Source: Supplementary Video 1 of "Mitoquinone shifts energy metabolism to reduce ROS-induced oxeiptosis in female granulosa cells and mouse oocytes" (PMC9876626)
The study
The authors expose the human ovarian granulosa cell line HGL5 to oxidative stress with hydrogen peroxide (0.8 mM), with or without pretreatment with 10 nM MitoQ, a mitochondria-targeted antioxidant, and test its effect on mitochondria, energy metabolism and cell death.

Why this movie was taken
It is one of two time-lapse videos of HGL5 cell morphology, filmed directly after the peroxide treatment. The file has no descriptive caption. The text cites Videos 1 and 2 together, for peroxide alone and for MitoQ pretreatment plus peroxide, so which condition this is remains unsure. Single greyscale panel from a NanoLive 3D Cell Explorer at 37°C and 5% CO2; no fluorescent marker is mentioned for this imaging, so it is probably label-free (grey level reflecting refractive index). Printed clock 0 to 89 min over 271 frames, so about 20 s per frame if evenly spaced. Scale bar 10 µm. It is not stated whether the file is one continuous field.

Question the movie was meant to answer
How do the shape, surface and behaviour of granulosa cells change, if at all, over time after peroxide exposure in this condition?

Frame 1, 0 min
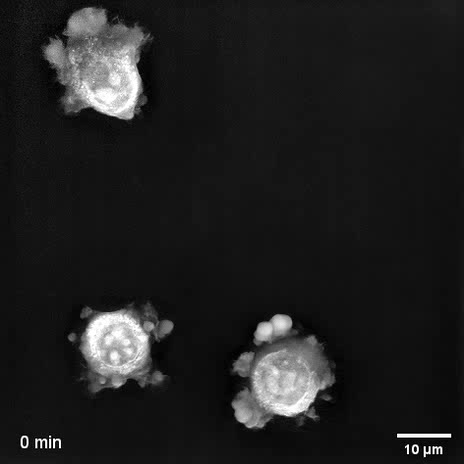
These are three separate HGL5 cells, a human granulosa line. In the follicle, granulosa cells surround the oocyte, feed it through gap junctions and make steroids, work that leans on healthy mitochondria. Peroxide enters cells readily and oxidises protein thiols and lipids, straining mitochondria, ion pumps and the actin cortex; MitoQ, drawn into mitochondria by their membrane potential, should limit the damage there. The movie asks whether cell shape and surface hold up under this load, though which condition we are watching is unsure.

The cells already look rounded and poorly spread. Contrast probably follows refractive index, so the bright granular rim around each nucleus is likely crowded cytoplasm packed with organelles, and the dense bodies inside the nuclei are probably nucleoli. All three carry surface protrusions: smooth, round lobes on the two lower cells suggest blebs, where pressure pushes membrane away from a weakened or contracting cortex, while the upper cell is more irregular, with a broad lobe and fine spikes that could be ruffles or retraction fibres. The nuclei remain visible and the cell bodies dense, so none has obviously lysed. Without a pre-treatment frame, early peroxide injury cannot be separated from recent plating, since freshly attaching cells also round up and bleb.

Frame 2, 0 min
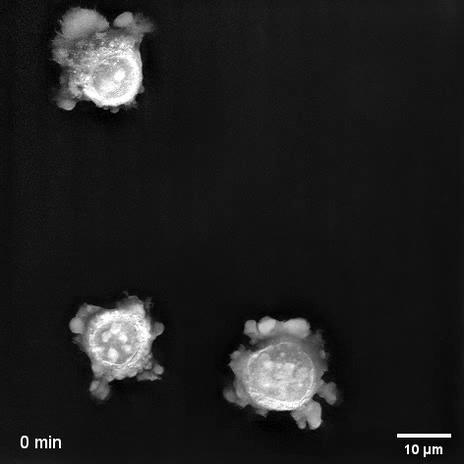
All three cells are actively blebbing, remodelling their surfaces within the same clock minute. On the lower right cell, the large lobes on its lower left flank have shrunk away, a new cluster bulges from the lower right, and the paired blebs on top have become a broader row. The lower left cell has lost its outlying bleb on the right and gained lobes elsewhere. The upper cell now has a distinct round lobe beside its broad one, so it is blebbing too, not just ruffling.

In other cells, cytoplasmic pressure inflates a bleb where membrane parts from the cortex, then actin regrows beneath it and myosin II pulls it back, at a cost in ATP. Turnover this fast suggests these cells still have energy and a contractile cortex, though rotation could account for some repositioning. The nuclei and their dense bodies persist; the sharper nuclear outlines may only reflect a shift in optical section.

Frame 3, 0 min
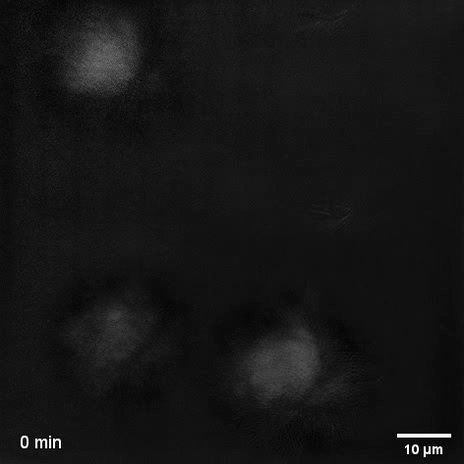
The cells' condition can't be read at this moment, and the fading should not be taken as injury. All three HGL5 cells lose their blebs, nuclear outlines and nucleoli together within the same clock minute, and faint fringes appear in the empty medium between them, so the microscope has most likely lost focus or failed to reconstruct this frame.

Lysis could also dim a cell in this kind of contrast, because escaping protein lowers its refractive index. But three separated cells would be unlikely to rupture in step, and in other cells rupture usually leaves a visible nucleus and collapsed remnant rather than an even haze. Each haze lies where a cell body was, so the cells have stayed in place, probably still attached to the dish. Whether the blebs are still expanding and retracting is hidden; the next sharp frame should show whether the nuclei and dense cytoplasm persist.

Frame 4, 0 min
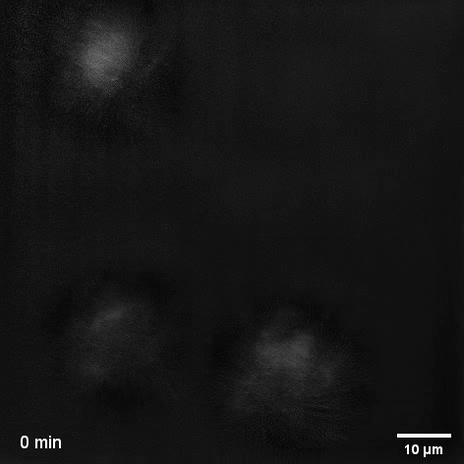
The three HGL5 cells stay in place, but whether they are still blebbing or under strain cannot be read, because no nucleus, nucleolus or membrane edge has come back into view. The blur now spans at least two sampled frames, so lost focus looks likelier than a single failed reconstruction; focus might be drifting as the dish settles after peroxide was added.

The haze over the lower right cell has changed from a broad, smooth mass to a smaller notched patch with fainter material below, and the upper cell's haze is more compact. Blebs swelling and retracting outside the focal plane could reshape it this way, since these cells were remodelling within this same minute, but a further focal shift would do the same to all three. Shrinkage or leakage of cytoplasm therefore cannot be inferred, and the dimness remains no evidence of lysis or of MitoQ protection.

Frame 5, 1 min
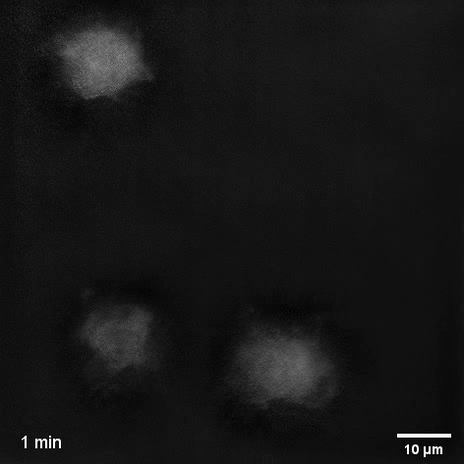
All three HGL5 cells are still compact, dense bodies at their original sites, which weakens the case for lysis: they regain contrast together, as refocusing would produce, whereas a ruptured cell would not refill with protein within about a minute. Recovery is only partial, with no nucleus or nucleolus resolved, so nuclear condition remains unknown.

The outlines that have returned are angular rather than lobed. The upper cell tapers to a point at its lower right, the lower left cell has blunt corners, and the lower right cell has a ragged lower margin. If the optical section now lies near the dish, these corners could be adhesion sites where actin bundles hold the membrane while the edge between them pulls inward, with the blebs out of view above. Real bleb retraction would also smooth the outline, so I would not conclude that blebbing has stopped, or that peroxide or MitoQ has altered the cortex.

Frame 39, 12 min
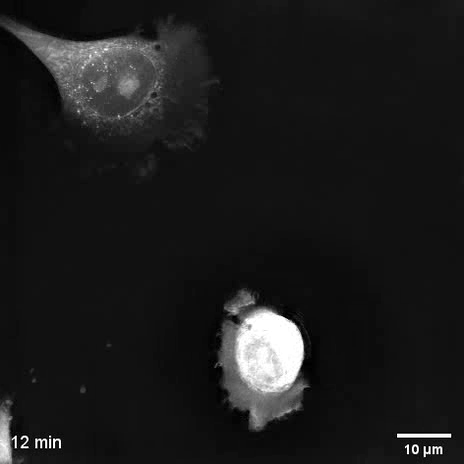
The HGL5 cells keep blebbing while they begin to crawl and spread, each on its own course, so stage drift cannot explain it. They return to focus within the 1 min mark with intact nuclei and plentiful blebs, confirming that the haze was optical and blebbing had not stopped. The upper cell also carries several dark round vacuoles at 1–2 min, possibly macropinosomes.

The upper cell heads out of the field until little more than its front shows at 10 min, then comes back by 12 min with a broad thin lamella ahead and a tail behind. Its lower contrast fits a cell flattening as Arp2/3-type actin networks push the membrane and new adhesions hold it, so the early rounding now looks more like incomplete attachment than injury. The lower left cell has almost left the field. The lower right cell remains thick and rounded, but thin sheets and blebs spread from its base, shifting sides as if it had no stable front.

Perinuclear bright specks in the upper cell are probably lipid droplets, common in steroid-making cells. Such motility requires ATP, so peroxide has not yet disabled these cells; whether MitoQ helped is unknown. Steps of over 10 µm in two minutes are unusually fast, if the clock is right.

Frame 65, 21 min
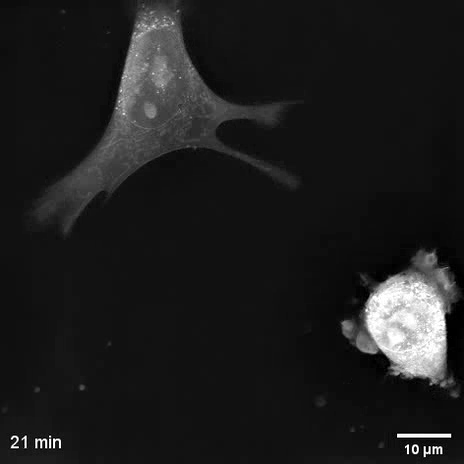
The upper HGL5 cell stays spread but cannot keep a single front. It draws in its tail, its broad lamella scallops into separate arms by 15 min and collapses, and it stretches out a long process by 16 min. It then builds a second lamella on the opposite flank, which by 21 min has narrowed to two arms. Its smooth concave edges suggest actomyosin pulling between adhesions at the tips. The nucleus and two nucleoli look intact; fine cytoplasmic threads are probably mitochondria, so gross fragmentation isn't evident, though their function is unknown.

The lower right cell travels about 25 µm while specks on the dish stay put, so this is real migration. It remains thick, extending thin sheets and round blebs on shifting sides, so blebbing and crawling go on together in the same cell. The lower left cell has left the field.

Neither visible cell shows lysis or lasting collapse, but unstable fronts could reflect peroxide stress or ordinary random exploration.

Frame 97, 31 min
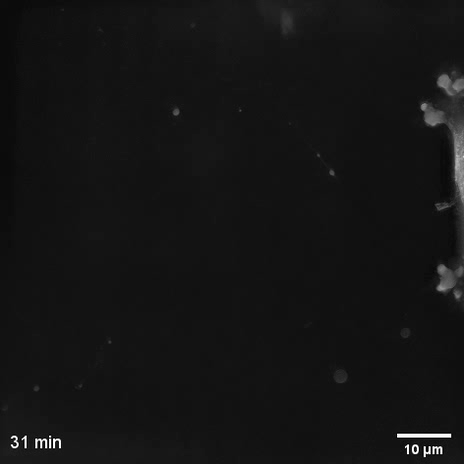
The upper HGL5 cell reverses polarity and leaves the field. Its two arms refill into a lamella by 22 min while the opposite process thins, but by 26 min the body has gone and that lamella remains as the fan-shaped end of a long, taut process. This splits into fingers, and by 27 min, one frame later, all of it has gone, leaving a fine beaded thread along its line, probably a retraction fibre of membrane still stuck to the dish. Sudden adhesion release and elastic recoil could explain so abrupt a withdrawal, though a longer real interval between frames would also make it look abrupt.

The other cell keeps blebbing as it moves out. It reaches a beaded process to within a few micrometres of the fan, but contact is not evident, so contact repulsion remains a guess. By 31 min its visible margin stretches over about 40 µm between two bleb clusters, consistent with spreading under tension between anchored corners.

The nearly empty field therefore reflects departure, not visible lysis, but these cells' later fate is unknown. Faint discs near its former position could be shed blebs or debris.

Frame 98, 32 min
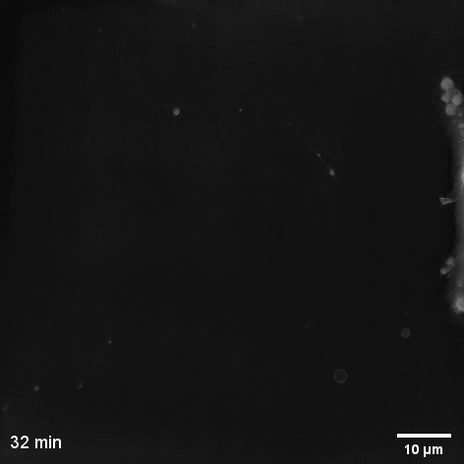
The HGL5 cell at the field's edge is still blebbing and pulling its edge inward. At the upper corner, the broad outlying lobe from 31 min is gone and a tight bunch of about four round blebs sits 3 to 4 µm further in. At the lower corner, a bulky cluster has given way to two small blebs and a separate bulge. Recovery of some blebs and inflation of others would fit actomyosin pulling on a cortex that repeatedly detaches, so contraction probably remains active.

The margin between them stays smooth and concave, but the small frayed projection on it shifts about 1.5 µm with little change of shape, while the beaded thread stays fixed. The projection is therefore carried by the cell rather than glued to the dish. These shifting corners weaken my reading of firmly anchored ends.

The larger disc has not moved but has abruptly gone hollow: its centre loses about 70% of its signal above background between these two frames and a rim remains, while the smaller disc is unchanged. A focus change should have dimmed both, so the larger one looks like a closed membrane vesicle, perhaps a shed bleb, whose wall has just given way and let its protein out.

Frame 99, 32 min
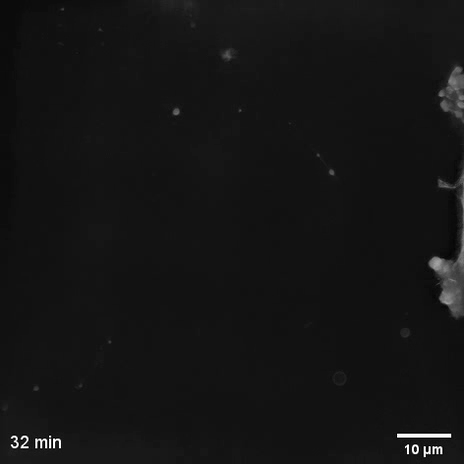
The HGL5 cell is pushing its lower corner outward while drawing back the margin between its corners, all within the same clock minute. Where there were two small blebs and a separate bulge, a broad lobed mass now reaches about 3 µm further out, with one dense round bleb at its tip and a few fine spikes. Local cortical detachment with pressure-driven flow of cytoplasm could fill it this quickly, while actomyosin tension along the concave edge would explain the withdrawal. The two corners extend and retract independently of each other.

The upper corner now shows more, smaller blebs, though sharper focus may reveal some of them. The frayed projection slides about 3 µm along the margin and hangs from a longer, bent stalk while the beaded thread stays fixed, supporting a projection carried by the cell.

The larger disc stays hollow and the smaller stays filled, so the loss of content was a single abrupt step rather than a slow leak, as expected if a shed bleb had burst. Blebbing this vigorous argues against a dead cell, but not against peroxide injury.

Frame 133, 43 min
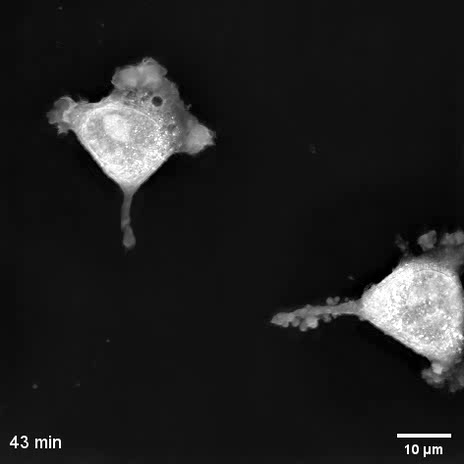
Both HGL5 cells now in view keep reversing polarity, and the departures were not death, at least for the cell at the field's edge: it returned whole, dense with specks and ringed by round blebs. Until 41 min its blebs crowd the advancing flank while a tail trails behind. By 43 min the body has pulled back about 12 µm the other way, and a bleb-studded process some 17 µm long stretches out to where the leading blebs had been. Those blebs probably held to the dish as actomyosin contraction drew the body away, turning front into tail.

The upper cell, perhaps one that left earlier, enters behind a spiky lamella, rounds up by 35–37 min, then respreads into a four-cornered shape with a thin process opposite a new lamella. A dark disc in its thin cytoplasm could be a fluid vacuole, perhaps a macropinosome. Intact nuclei and repeated rebuilding argue that both cells still have usable ATP, though persistent blebbing could be peroxide stress.

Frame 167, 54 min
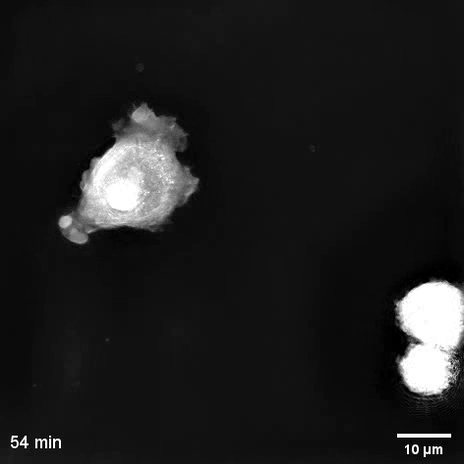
The HGL5 cell at the field's edge appears to divide. By 49 min it has drawn in its processes, its blebs have vanished and it is a dense, smooth sphere about 18 µm wide, which it stays until 52 min, when it elongates with blebs bulging at one end. By 53 min there are two round bodies, and at 54 min they touch across a narrow cleft, as when an actomyosin ring pinches a mitotic cell. In other cells, polar blebs accompany cytokinesis. Apoptotic fragmentation or a second cell arriving remains possible, because saturation hides the chromosomes and the edge cuts off part of the cell. Rounding through cleavage in about four minutes is far too fast for human cells, adding to my doubt about the clock.

The upper cell twice swaps lamella and tail by 47 min, rounds up by 50 min, then respreads without dividing; unlike the other, it keeps thin sheets around its base while round. Its dense 6 µm body could be a nucleolus, condensed chromatin or an overlying bulge. If division is confirmed, peroxide had not blocked mitosis, and some earlier rounding or blebbing need not mean injury.

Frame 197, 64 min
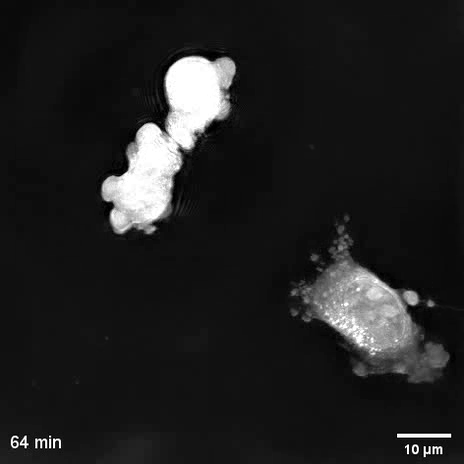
A second HGL5 cell now appears to divide, while the earlier edge pair looks like living daughters. By 56 min both members of that pair have granular cytoplasm again, and at 58 min they lie apart with their own processes. One then moves into view, respreads, and by 62 min shows an outlined nucleus with several nucleoli, as expected after mitotic exit. This makes apoptotic fragmentation unlikely. The beaded thread it trails could be a stretched intercellular bridge or a retraction fibre.

The upper cell blebs all round at 57 min, then draws in its edges and is a smooth sphere about 17 µm wide from 58 to 63 min, consistent with mitotic cortical stiffening and osmotic swelling. By 64 min it is two blebbing bodies across a narrow cleft, fitting actomyosin ring constriction, though saturation hides the chromosomes.

Two human cells apparently dividing in minutes suggests the clock understates real time. Peroxide, with or without MitoQ, apparently spared mitotic machinery in at least one cell.

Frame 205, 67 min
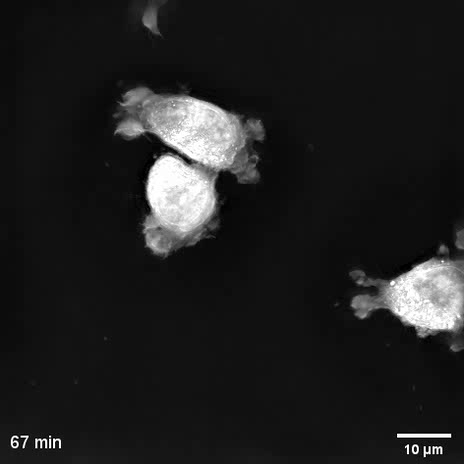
The apparent division finishes as two living HGL5 daughters, which greatly weakens apoptosis as the alternative. Their large blebs subside by 65 min, and thin sheets then spread from around each rounded body, mainly away from the shared cleft. Granular cytoplasm and an emerging nuclear outline show in the upper daughter by 66 min and in its sister by 67 min, fitting nuclear re-formation and flattening as mitotic cortical tension relaxes and actin-driven lamellae regain adhesion. The upper daughter elongates with ruffled lobes at both ends; its sister stays rounder and thicker. They still touch at one side of the cleft, perhaps at a midbody bridge, but abscission cannot be judged.

The earlier daughter contracts and moves about 12 µm toward the field's edge. It extends a process roughly 12 µm long by 66 min and withdraws it by 67 min, leaving bleb-tipped arms elsewhere.

These cells retain working cytoskeletons and probably usable ATP, though lasting peroxide damage isn't excluded. Respreading within two clock minutes again suggests compressed time. A tapered process entering from above probably belongs to another cell.

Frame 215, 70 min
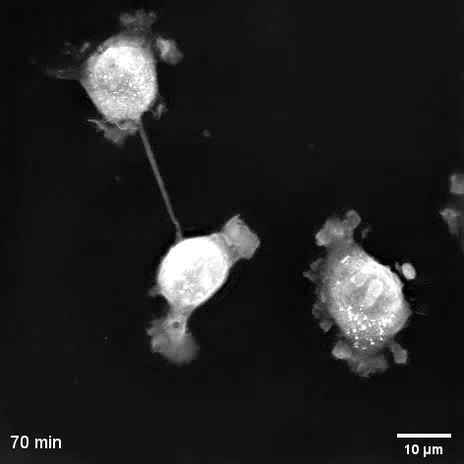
The two newborn HGL5 daughters crawl apart while still joined by what is almost certainly the intercellular bridge left by cytokinesis. A short stub in their cleft at 67 min lengthens mainly between 68 and 69 min, and by 70 min it is a smooth, straight strand about 23 µm long. Each daughter's front spreads away from its sister, so opposed traction probably draws out the bridge, whose microtubule bundle and membrane resist breaking. No midbody can be picked out with confidence, and abscission is not visible. This makes a bridge more plausible for the earlier pair's beaded thread.

The upper daughter opens dark round vacuoles in its lamella at 69 min, perhaps macropinosomes; they are no longer evident by 70 min, when it has pulled in its tail and rounded up. The earlier daughter crawls fully back into view, with clear nucleoli and bright, droplet-like specks clustered beside its nucleus. Motility and re-formed nuclei in all three argue against peroxide having crippled them, though the role of MitoQ remains unknown.

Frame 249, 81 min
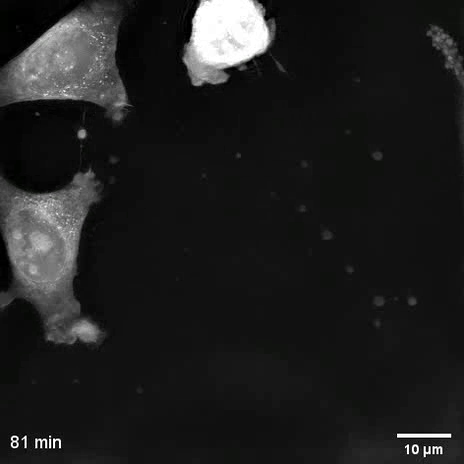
The two daughters remain tethered while they part, meet and part again. At 71–72 min the lower one spreads a broad lamella away from its sister, then lets go of the dish and within one frame rounds up beside her, so the bridge shortens to a few micrometres by 73 min. From 74 min it is drawn out again to about 22 µm, now thinner and with a spindle-shaped swelling near its middle. By 81 min the strand is a barely resolved thread about 13 µm long carrying a bead nearly 2 µm wide. That bead is probably the midbody, the dense core beside which ESCRT-III cuts, although cytoplasm beading on a stretched tether could look similar. I see no break.

The lower daughter touches the earlier one at 74–76 min, loses it, then meets it again by 78 min with a process apparently beneath it. That contact is pulled into a long tail, gone by 81 min, when the earlier daughter rounds up at the field's edge. It also joins briefly, by a thin strand at 75 min and blebs at 77 min, with another cell at the opposite edge. Contact repulsion is possible, but no contact lasts. Discs remaining where the earlier daughter crawled are probably shed membrane. Peroxide has not visibly stopped spreading or migration.

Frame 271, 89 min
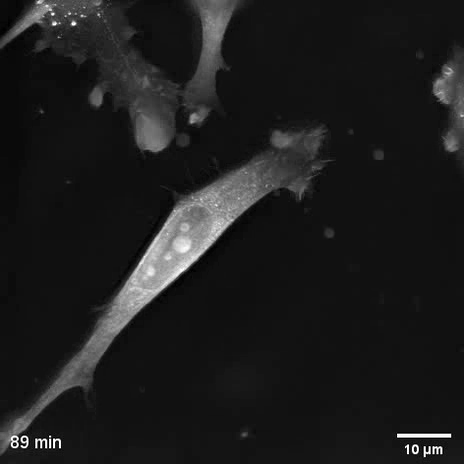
The lower daughter trades three competing arms for one axis. From 83 to 86 min it pulls on arms at three corners, its concave edges suggesting actomyosin tension between them. By 87 min the arm toward the field's edge has let go, leaving taut retraction fibres, and the cell springs into a spindle over 80 µm long. Its nucleus, squeezed sideways, stretches to about 18 µm with its nucleoli intact, while the cytoplasm gains contrast, probably by thickening. Wavy threads in the neck at 86 min are probably elongated mitochondria.

The upper daughter rests an arm on its sister at 83–84 min, thins and withdraws it by 86 min, then turns back: a ruffling lamella advances over the bead from 87 min and ends in a smooth lobe about 10 µm from the spindle. The bridge outlasts the recoil of its sister's arm, a complete thread at 87 min; faint aligned fragments still point to the lower daughter at 88 min. After that it is too thin to follow, so whether the sisters have separated stays open.

The rounded earlier daughter sends down a process by 83 min, so its rounding was not collapse. To the end, these cells show no visible lysis, but this alone cannot be credited to MitoQ.

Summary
HGL5 cells keep their shape by balancing actin-driven protrusion, adhesion and actomyosin contraction, all of which need ATP. At 0 min three rounded cells bleb vigorously; the haze that follows, over by the end of 1 min, is optical. By 12 min they are crawling, and at least one spreads thin lamellae while blebbing continues. From 12 to 47 min they repeatedly reverse polarity, trading fronts for tails; around 32 min the field is nearly empty because cells left, not because they visibly died. Two cells then become smooth spheres and appear to divide, one at 49–53 min at the field's edge and one at 58–64 min. The second pair's daughters respread and crawl apart on a bridge about 23 µm long by 70 min, which is still complete at 87 min; separation is not seen. At 89 min one daughter is a polarised spindle with a clear nucleus and nucleoli, while its neighbours still carry lobes or blebs. Spheres lasting three to five clock minutes are far too brief for human mitosis, and adherent human fibroblasts take 2–3 h to separate (PMC5823655), so the clock probably understates real time several-fold, or the footage is not continuous.

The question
The movie answers this partly. Cell shape changes profoundly, from compact blebbing cells (0 min) through unstable lamellae (12–47 min) and mitotic-looking rounding and cleavage (49–64 min) to flattened or elongated cells (81–89 min). Surfaces stay active, with blebs appearing and retracting, and no cell in view visibly lyses or collapses for good. The companion video, of the other condition, shows what failure looks like: four initially spread cells retract their processes by about 32 min, carry blebs that persist instead of turning over, form fluid-filled blebs, then swell into large pale balloons and lose cytoplasmic contrast at about 87–95 min, leaving dense nuclei. That fits necrotic rupture after swelling, as peroxide causes in other cells (PMC10657445). The cells here therefore fare far better. Survival would suit MitoQ pretreatment, but the files do not say which condition is which, the two fields start in different states, each shows only a few cells, and there is no untreated control, so neither protection nor the cause of the early blebbing is shown. Cells that left the field are unaccounted for.

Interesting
First, two cells apparently divide after 0.8 mM peroxide. In other cells such oxidative stress often arrests the cycle; HGL5 was immortalised with papillomavirus E6/E7 genes (PMC9779643), which weaken p53 and Rb checkpoints, so these cells may slip through. I am confident of division at 64 min, fairly so at 52–53 min, whose products respread with nuclei, and unsure of the cause. Verified timing, a DNA dye and γH2AX staining, with untreated cells, would test it.

Second, the sisters' bridge stretches, shortens and stretches again (67–81 min) and outlasts an abrupt recoil of one sister at 87 min. In some epithelial cells tension on the bridge delays ESCRT-III cutting (PMC9730121), while in fibroblasts traction can finally rupture it (PMC5823655), so repeated pulling may have kept these sisters joined. Confidence is moderate that it is one bridge throughout, low on the mechanism; labelled tubulin and CHMP4B, followed to the break, would distinguish these.

Third, cells leave beaded threads and discs on the dish, and at 32 min one disc loses about 70% of its central signal in one frame while its neighbour is unchanged. That is probably a shed bleb bursting and losing protein, though migrasome-like bodies remain possible for the threads. Confidence is moderate for the burst, low for the origin; a membrane dye, annexin V and tetraspanin-4 labelling, with and without peroxide, could tell.

